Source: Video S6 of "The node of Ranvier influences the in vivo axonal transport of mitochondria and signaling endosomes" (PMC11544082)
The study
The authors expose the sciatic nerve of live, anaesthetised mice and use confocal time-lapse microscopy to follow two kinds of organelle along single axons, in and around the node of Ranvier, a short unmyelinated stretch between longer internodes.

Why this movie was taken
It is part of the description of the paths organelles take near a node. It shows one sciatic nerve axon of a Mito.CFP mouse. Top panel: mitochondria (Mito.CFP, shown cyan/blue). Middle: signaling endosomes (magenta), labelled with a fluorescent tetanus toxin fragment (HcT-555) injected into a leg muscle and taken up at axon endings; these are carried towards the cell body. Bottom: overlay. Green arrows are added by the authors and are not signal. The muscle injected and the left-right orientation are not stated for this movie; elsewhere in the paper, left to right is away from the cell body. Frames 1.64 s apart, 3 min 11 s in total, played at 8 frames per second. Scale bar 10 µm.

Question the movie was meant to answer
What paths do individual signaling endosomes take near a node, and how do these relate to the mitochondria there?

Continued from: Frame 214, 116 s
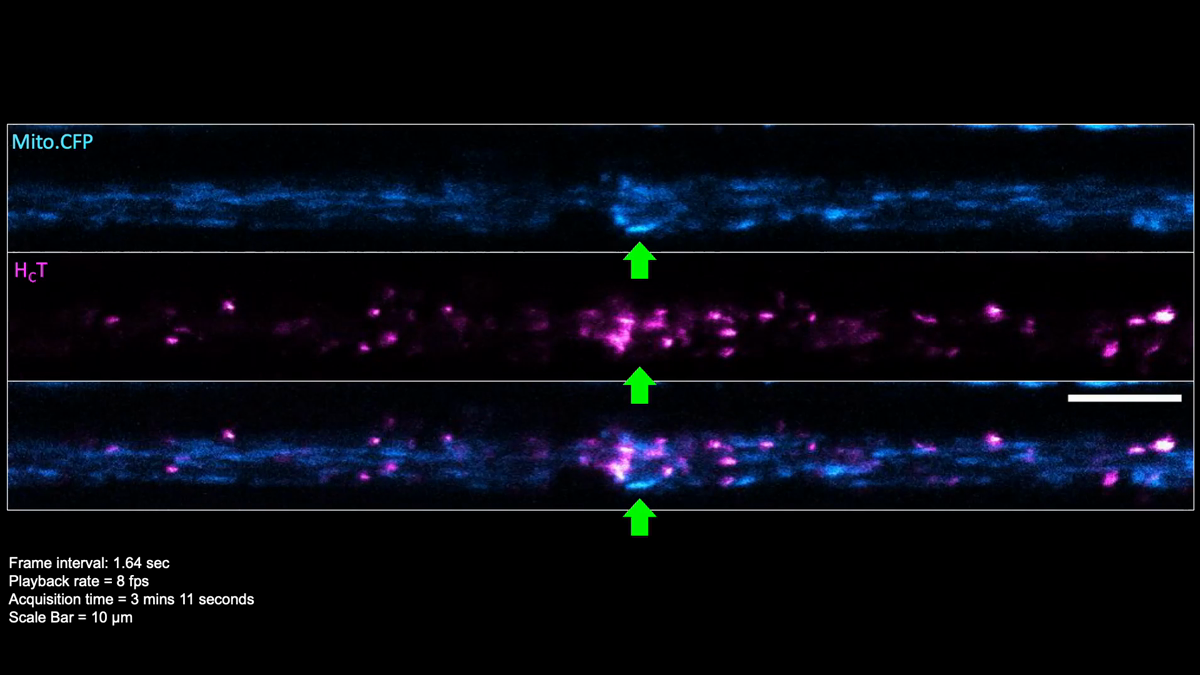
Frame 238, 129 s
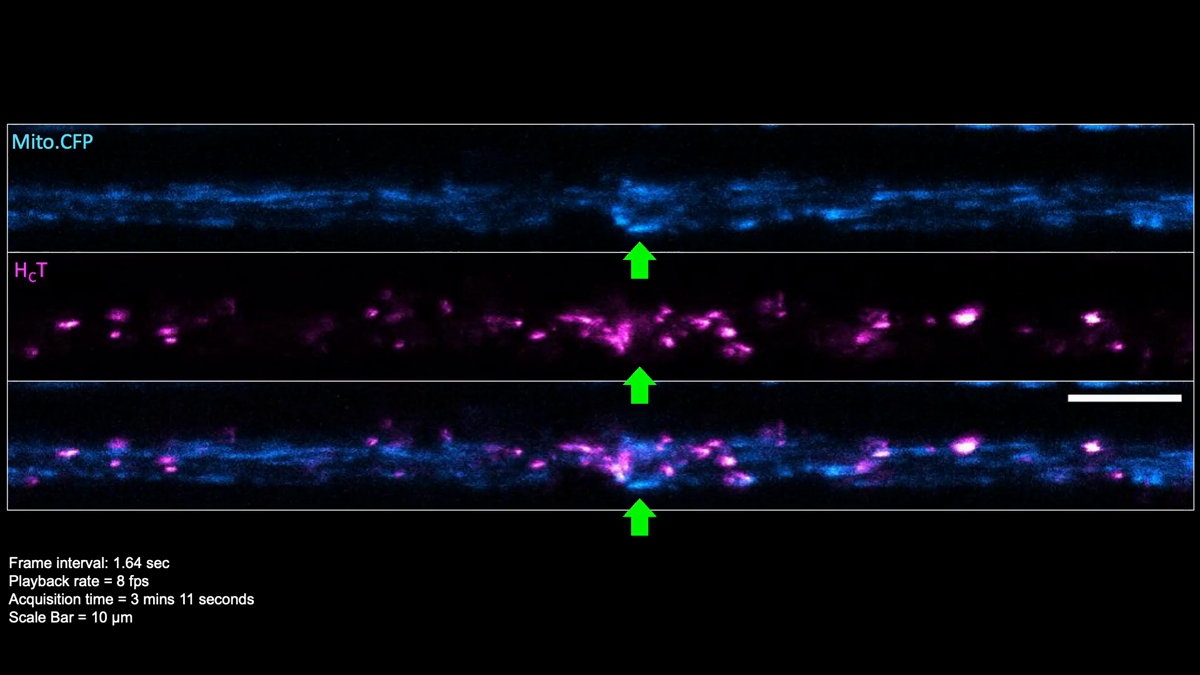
A fresh wave of endosomes is converging on the distal side of the node. The bright HcT carrier that appeared at the distal edge barely moves until about 120 s, then accelerates to 2–2.5 µm/s along one side of the axon. That would fit more complete dynein engagement. A dimmer carrier starts sooner along the opposite side at nearly 3 µm/s, so supply uses at least two lanes. The pair stalled farther in also departs at 2–3 µm/s, and endosomes then gather about 20 µm distal to the crowd and at the abreast site. Another bright carrier follows by 129 s.

The crowd at the mouth neither grows nor clears yet, so the wave is still upstream of it. By 129 s it draws a short file into the narrow part, with two puncta ahead, probably the start of another release. Proximally, scattered carriers run past parked endosomes. There, the mitochondrion heading for the soma and another moving away from it meet near 123 s about 30 µm beyond the mouth, and traffic continues in both directions, so the axon carries opposing organelle streams side by side. Parked Mito.CFP strands under both distal lanes hold their pattern, so this surge needs no visible mitochondrial rearrangement there.

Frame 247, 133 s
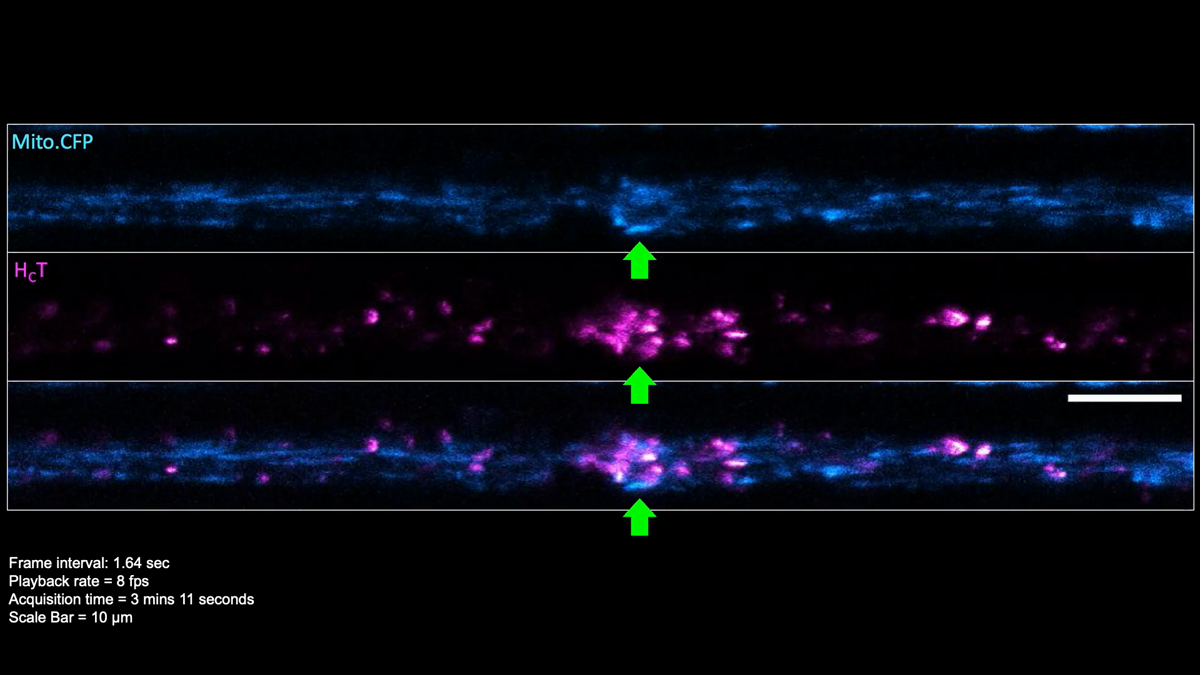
The incoming wave is now backing up behind the constriction, so the queue grows by arrival, not by release. The file drawn into the narrow part at 129 s did not become a sustained release: a few endosomes leave at roughly 1 µm/s, the narrow part behind them nearly empties, and the HcT crowd broadens about 3 µm distally. Endosomes that lay between the mouth and the abreast site appear to have joined it.

Farther out, the gathering about 20 µm distal to the mouth breaks up, its members probably running inward at 2–4 µm/s before several line up again at the abreast site. The bright carrier that had been running now stalls, while the one behind covers 5–6 µm at over 3 µm/s, slows, and closes in. Batches may therefore form in the internode when moving endosomes catch paused ones, perhaps at a shared obstacle. The enlarged crowd now overlies the dense Mito.CFP strands, which hold still, so mitochondria could crowd the approach without being shown to cause the delay.

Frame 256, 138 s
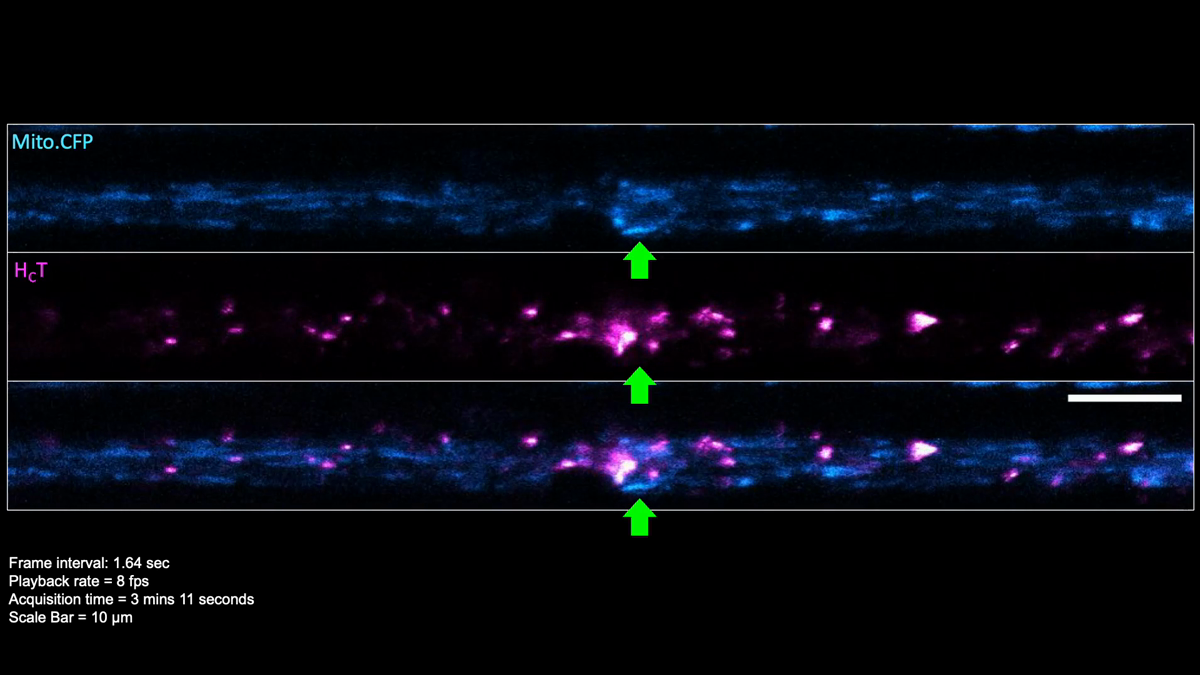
The queue is starting to discharge into the constriction while new supply keeps arriving. The crowd that had spread distally draws in: by 138 s most HcT signal sits in a bright clump about 1–1.5 µm nearer the narrow part, its distal side is thinner, and a short file leads forward. One endosome slips out ahead by 137 s, then advances at only about 0.8 µm/s. This repeats the compaction before the 60–66 s release, so clearance probably begins with cargo gathering onto a few shared tracks. The abreast group thins too, with puncta appearing between it and the mouth.

In the distal internode, the two bright carriers close up by 135 s, then a compact one pulls ahead, reaching about 3 µm/s, while the larger lags at 0.4, then 1.1 µm/s. The rear carrier may have overtaken on a neighbouring track, or the stalled group split; either way, contact did not lock them together. Another carrier enters at about 2 µm/s. The mitochondria at the mouth stay put, while one in each internode keeps moving toward the soma at about 1 µm/s, slower than the running endosomes around them.

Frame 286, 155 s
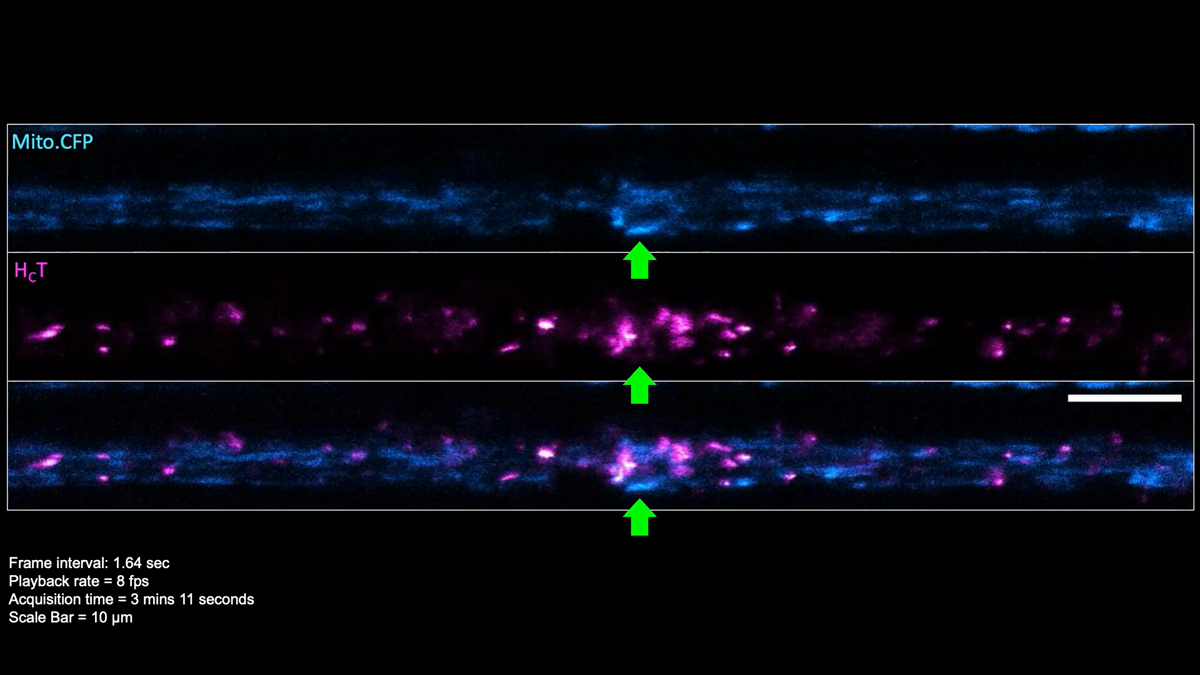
Arriving endosomes pass from one holding site to the next, and slow progressively as they near the node, so supply still outpaces release. The compact HcT carrier reaches about 2 µm/s after 141 s, passes the abreast site and seems to reach the mouth by 149 s. The larger carrier follows at just over 2 µm/s and broadens at the abreast site by 147 s. It or its members then advance at about 1 µm/s and stop roughly 5 µm short of the mouth clump by 155 s. The abreast site keeps other endosomes, so it delays cargo without blocking it.

After a few endosomes leave, the mouth crowd compacts again by 147 s. A bright one is inside the constriction by 152 s and near its proximal exit by 155 s, advancing at about 1 µm/s or less, with another ahead. It may have been queued, or it may be the compact carrier passing through the queue, so release need not follow arrival order. Mitochondria near the node hold still. In the distal internode one moving toward the soma slows and comes to rest, and in the proximal internode another runs outbound toward the node, so mitochondria too travel in bouts. Uneven dynein engagement or limited track access remain plausible causes of the endosome delays.

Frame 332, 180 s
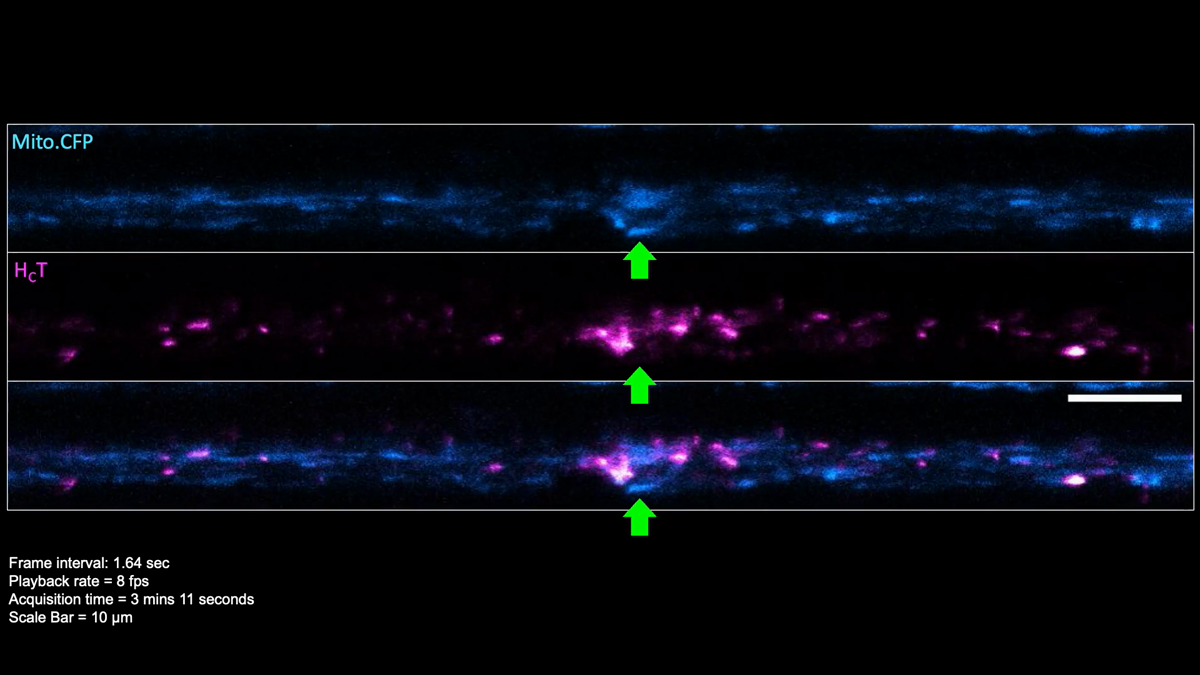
Endosomes are clearing the constriction in short bursts, then speeding up in the internode beyond. The bright endosome at the proximal exit at 155 s moves on, stalls just beyond at 157–159 s, advances in short steps, and from 164 s runs at about 3 µm/s, then 4 µm/s, probably as its dyneins engage more fully. Behind it, the mouth crowd draws out a file, and by 163 s two elongated HcT carriers lie in the narrow part. By 167 s both have left, averaging about 1.9 µm/s and staying 2–4 µm apart, probably in tandem on shared tracks. Slow passage is therefore not fixed by the narrow axon itself.

After this pair, release becomes sparse again. From 171 s the crowd reaches about 3 µm into the narrow part, but by 180 s only a single dim endosome lies beyond. Supply continues too: a bright carrier enters the distal internode at about 2.4 µm/s.

An outbound mitochondrion meanwhile approaches the constriction from the soma side, slowing from about 0.6 to 0.35 µm/s as it nears the exit and fading there. Mitochondria at the mouth hold their pattern through both release and renewed hold-up, so intermittent motor engagement or track access remains likelier than their movement as the cause.

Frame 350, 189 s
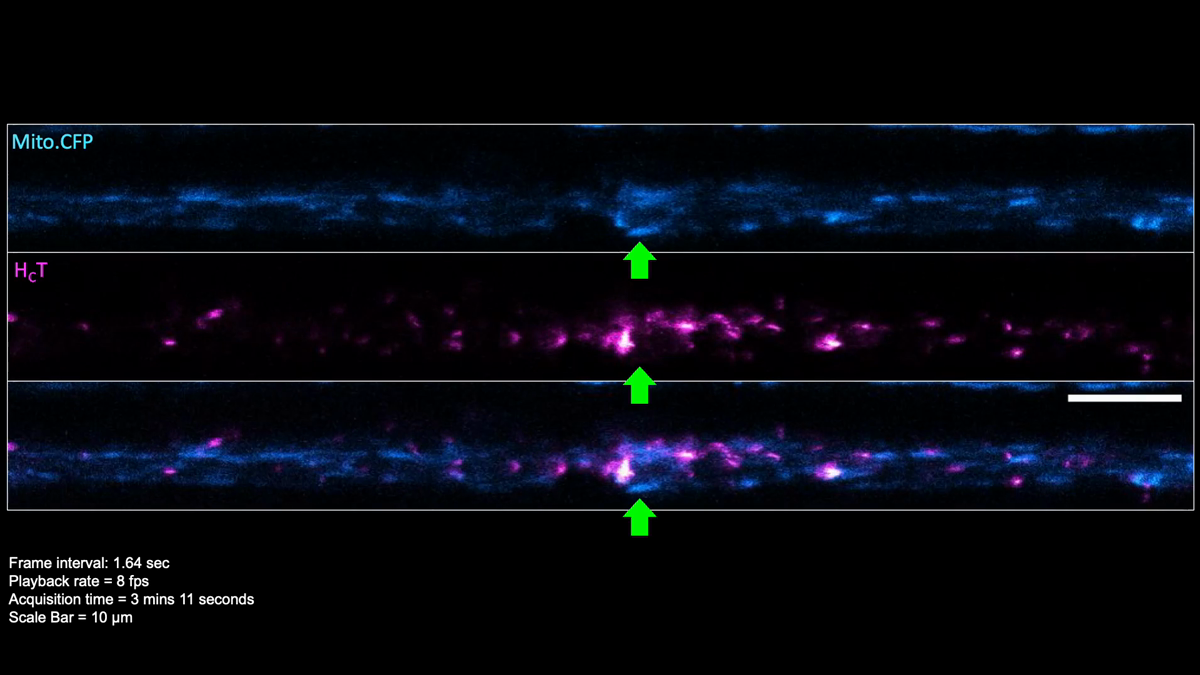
The axon ends the movie much as it began, with a standing queue at the constriction and endosomes speeding up once they are through. The queue is not growing in this stretch, so release roughly matches arrival. The bright HcT carrier runs about 21 µm through the distal internode along one side of the axon. It moves at 2.5–3 µm/s, nearly stalls around 184–186 s, then resumes and slows again to about 1.7 µm/s roughly 18 µm short of the mouth, well before the narrowing.

The bright clump stays at the mouth while a few endosomes draw ahead of it into a loose file, its front advancing at about 1 µm/s. The dim endosome released earlier hesitates beyond the exit, then accelerates to 3–4 µm/s, as if its dyneins engage more fully or its track clears. Farther along, an elongated carrier pauses, then runs at 2–3 µm/s, leaving a neighbour parked.

The dense mitochondria at the mouth hold their pattern, while in the proximal internode a few still move away from the soma at just under 1 µm/s. Endosomes thus share a corridor through the node but use several lanes on either side, passing parked and oncoming mitochondria; whether dense mitochondria slow their entry remains unresolved.

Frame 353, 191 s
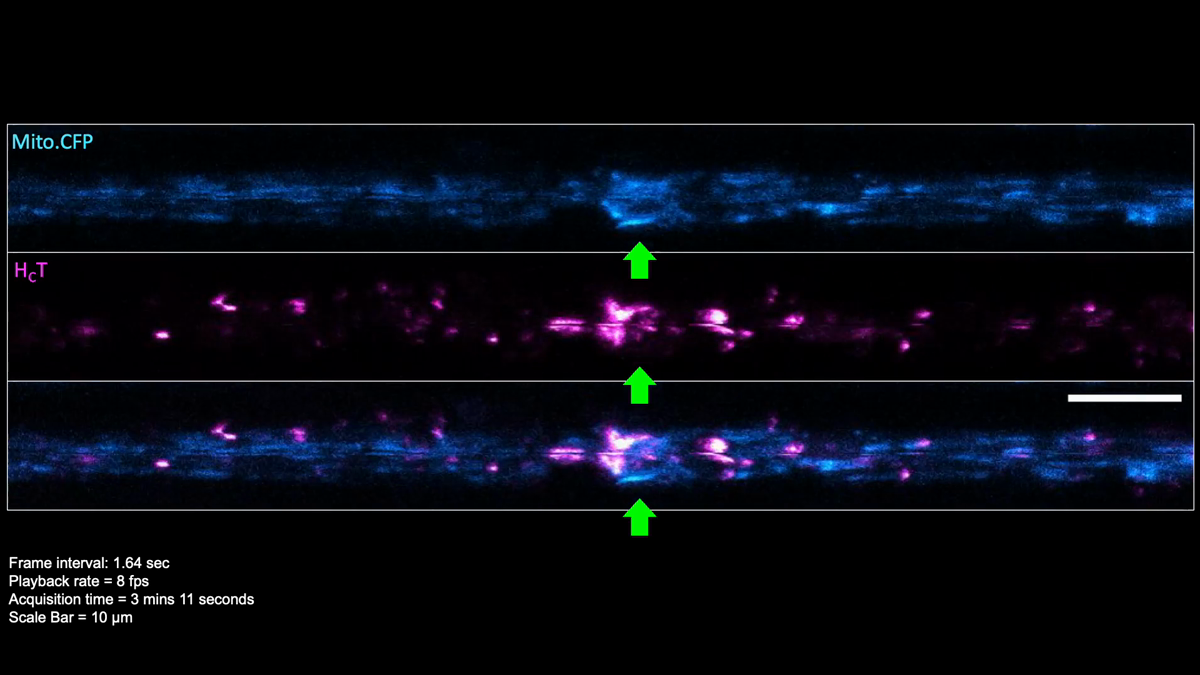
The movie has looped back to its start: this last image repeats the opening view of the axon, down to the scan streaks through the HcT groups, with only the arrows added. None of its endosomes arrived here from the 189 s positions, so the apparent jump of cargo is not transport. The mitochondria seem to shift by about 1 µm because the nerve had drifted slowly by that much over three minutes and the repeat undoes it in one step.

The last real observation of the system is therefore 189 s: a bright queue at the distal mouth, a loose file in the narrow part, endosomes held abreast about 8 µm distal, and single carriers running in both internodes. Because the opening image has its own place at 0 s, the crowd, abreast group and exit group seen here count once, as the state at the start. They cannot be used as evidence that the holding sites were occupied again.

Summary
The axon carries HcT-labelled signaling endosomes mainly in one direction, consistent with dynein-driven transport toward the soma, from a wide internode through a presumed node into the next internode. Carriers typically run at 2–3 µm/s, sometimes 4, in the internodes. They slow or pause at an abreast site about 8 µm distal to the node, then join a persistent crowd at its mouth. Small batches leave intermittently: the crowd compacts by 57 s and files into the constriction by 66 s; that batch pauses at the proximal exit until about 82 s. Another leaves at 103–111 s, and a pair crosses at nearly 2 µm/s by 167 s. New supply enlarges the queue at 133 s, but its HcT signal shows no lasting growth, so release roughly balances arrival. A few endosomes shuttle or move back toward the node (90–108 s).

Most mitochondria stay parked, but a mobile minority runs both ways at about 0.3–1.2 µm/s. One emerges from the proximal exit near 98 s and travels 40 µm toward the soma; another, outbound, slows as it nears the same exit by 180 s. The last image repeats the first, so observation ends at 189 s.

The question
Partly answered. Endosomes use several lanes distally, spread over about 3–3.5 µm, converge into a corridor about 2 µm wide through the constriction, and spread again beyond it. Paths are stop-and-go, with recurrent pauses at the abreast site, the mouth and sometimes the proximal exit (31, 60–91, 129–138 and 152–167 s show this best). Endosomes pass parked and moving mitochondria and are several times faster than the moving ones. The mouth crowd overlaps the densest Mito.CFP patch (31, 116, 138 s), but endosomes also stall at the mitochondria-poor exit (74–82 s). The movie therefore shows proximity, without establishing contact or that mitochondria cause pausing. Paths within the crowd, and mitochondrial movement inside the dense patch, cannot be followed. No marker confirms the node.

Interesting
1. Release is batched. Compaction precedes a file at 57–66 s and recurs around 138 and 147 s; overall, the mouth brightens about 3–5 s before the narrow part does. Cargo may gather on a few shared tracks, or motors may engage together. Moderately sure of the pattern, unsure of the cause. Faster imaging with sparse photoactivated cargo, and labelled microtubules, would test it.

2. Endosomes pause abreast about 8 µm before the mouth while others pass. This could be a paranodal or juxtaparanodal boundary where tracks end. Fairly sure the site recurs within this axon; its identity is a guess. Caspr and Kv1 staining, or electron microscopy of the same axon, could place it.

3. Some HcT puncta stay parked for most or all of the movie, several at or just beyond the edge of the Mito.CFP band (31, 116, 138 s), and a few reverse. Parked ones could be endosomes that lost dynein, degradative organelles, or HcT outside this axon; reversing ones may have engaged kinesin. Sure of both behaviours, unsure of their causes. Axolemma or myelin labelling, a lysosomal marker and dynein imaging would separate these.

